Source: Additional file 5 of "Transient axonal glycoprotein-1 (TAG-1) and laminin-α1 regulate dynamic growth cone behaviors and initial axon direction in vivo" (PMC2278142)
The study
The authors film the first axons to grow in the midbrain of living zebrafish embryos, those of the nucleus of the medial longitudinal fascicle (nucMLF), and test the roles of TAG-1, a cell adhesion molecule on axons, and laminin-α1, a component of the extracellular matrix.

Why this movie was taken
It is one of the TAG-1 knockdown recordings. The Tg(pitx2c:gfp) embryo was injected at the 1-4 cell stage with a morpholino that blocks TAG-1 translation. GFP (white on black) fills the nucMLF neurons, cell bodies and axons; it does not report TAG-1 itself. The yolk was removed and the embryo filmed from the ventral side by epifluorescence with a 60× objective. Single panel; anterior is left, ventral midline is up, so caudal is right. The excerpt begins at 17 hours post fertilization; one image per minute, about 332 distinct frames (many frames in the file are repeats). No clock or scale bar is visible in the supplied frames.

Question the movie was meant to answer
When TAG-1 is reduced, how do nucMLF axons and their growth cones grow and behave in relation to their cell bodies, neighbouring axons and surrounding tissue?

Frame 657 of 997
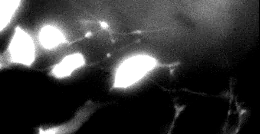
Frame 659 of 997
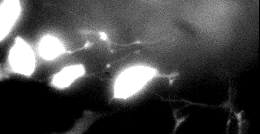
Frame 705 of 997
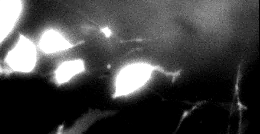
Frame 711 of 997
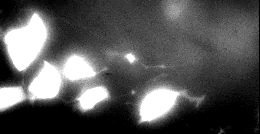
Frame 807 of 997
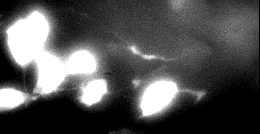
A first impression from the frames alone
A neuron loses its caudal axon, then draws out a process on the opposite, rostrolateral side. Seen: the soma tapers into the axon base as the free shaft shortens (682-705). The spike shrinks (711-739), the soma rounds up (767-796), and a tapered rostrolateral tail forms (about 853-995) and points at the tuft. Inference: losing the only axon may free the cell to choose a new axis, in the wrong direction here. Cut young axons in culture can be replaced by another neurite, so re-specification is plausible. A passive tail left as the soma shifts, or traction from the tuft, is also possible.

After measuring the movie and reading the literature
Neuron swaps its axon to the opposite side
In one zebrafish embryo with reduced TAG-1, one young brain neuron pulled its axon back into the cell body and later showed a tapering process on the other side, pointing at a growth cone; the source paper already pictures and describes this same event.

One neuron in one TAG-1 morphant embryo loses its caudal axon and later carries a process on its rostrolateral side. The loss is solid. The axon's knob leaves the overlying neighbour axon at about frames 657-669, the soma base is drawn into a cone, and the remaining spike shrinks to nothing by about 761-767. Within an uninterrupted segment its contrast falls from 28 to below zero while the overlying axon keeps 16-23, so the axon did not simply leave focus. The file does contain focus and field jumps, but none falls in that interval.

The new side is less certain. A tapering tail from the soma becomes separable at about 897-909, once the round and bean-shaped somas stop touching, and the axis has turned by roughly 110-130 degrees. By eye it runs along the bean-shaped soma to a spreading growth cone. Two tests of that continuity did not confirm it: a distinct ridge covers only 10-30% of the path, mainly near the soma. The strand lies against a saturated soma, which weakens the tests but does not rescue the claim. Figure 5A helps: at 6:07, after this movie ends, a strand from this soma leads to the growth cone.

The growth cone itself is first visible at the rostral junction beside processes of other neurons, then moves 15 px caudally and grows from 20 to 388 px by frame 935 before shrinking to 297 px. It may wholly or partly belong to another cell, a doubt the paper does not discuss. I put a new process from the round cell at about 70%, and ownership of the whole growth cone at about 45%. A passive tail is less likely, since the distance between the somas changes little.

Why the switch happened is untested. Contact failure, TAG-1 loss or release of the cell's axis by axon loss are all inferences from one cell. I saw no second example in five other movies, each sampled at only 14-16 frames.

The source paper already reports this event. It describes the retraction and 'what appeared to be a new axon' from the opposite side, marks this cell in Figure 5A, and discusses altered polarity. Figures 2, 3, 4 and 6 do not add to it. Related flexibility is known in retinal ganglion cells without laminin and after axotomy. The finding is real but not new, so interest is low.

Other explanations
1) Passive tail left as the soma moves: the round-to-bean distance varies only 29-36 px and ends near where it began (33.2 px at 711, 34.0 at 995), and the strand is still there at 6:07. But the gap does widen slightly after 889, when the tail becomes visible. About 10%.
2) The strand belongs to another neuron passing by. For: one focal plane, saturation, failed continuity tests. Against: the soma itself tapers into it. About 15% for the tail; about 55% that at least part of the growth cone is another cell's, since it starts at the junction and a second strand enters it.
3) Old axon only out of focus: the overlying axon keeps its contrast while the spike drops to zero. Under 5%.
4) The process was there before retraction: none is visible at 657-705, when the somas are apart, but it may have begun while the old spike was still retracting, because contact hid that side from about 735. About 10% for before, start time otherwise unknown.

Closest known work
PMC2278142 (opened): same cell, same event, same interpretation; only the doubt over growth-cone ownership and the in-focus control for axon loss are added here. PMC3087191 (opened, passages): without laminin-1, zebrafish retinal ganglion cells extend and retract neurites before one becomes the axon; similar flexibility, but before an axon is established and from laminin loss. PMC5561650 (opened, passages): a Drosophila dendrite converts to an axon after the axon is cut near the soma; replacement at a new site, but after injury. PMC1636330 (abstract only, not opened): retinal ganglion cell polarization in vivo.

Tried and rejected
Continuity of tail to growth cone on a fixed line and by two-sided peaks: not shown. Rings around the soma and mask width: saturation hides the new process's start. Length trace at 629-689 ran onto the neighbouring axon. Focus loss as the cause of axon disappearance: rejected by the control. My first draft gave the soma contact as 150-200 min; that was wrong, it is about 54 min. Literature searches gave nothing closer than the source paper.

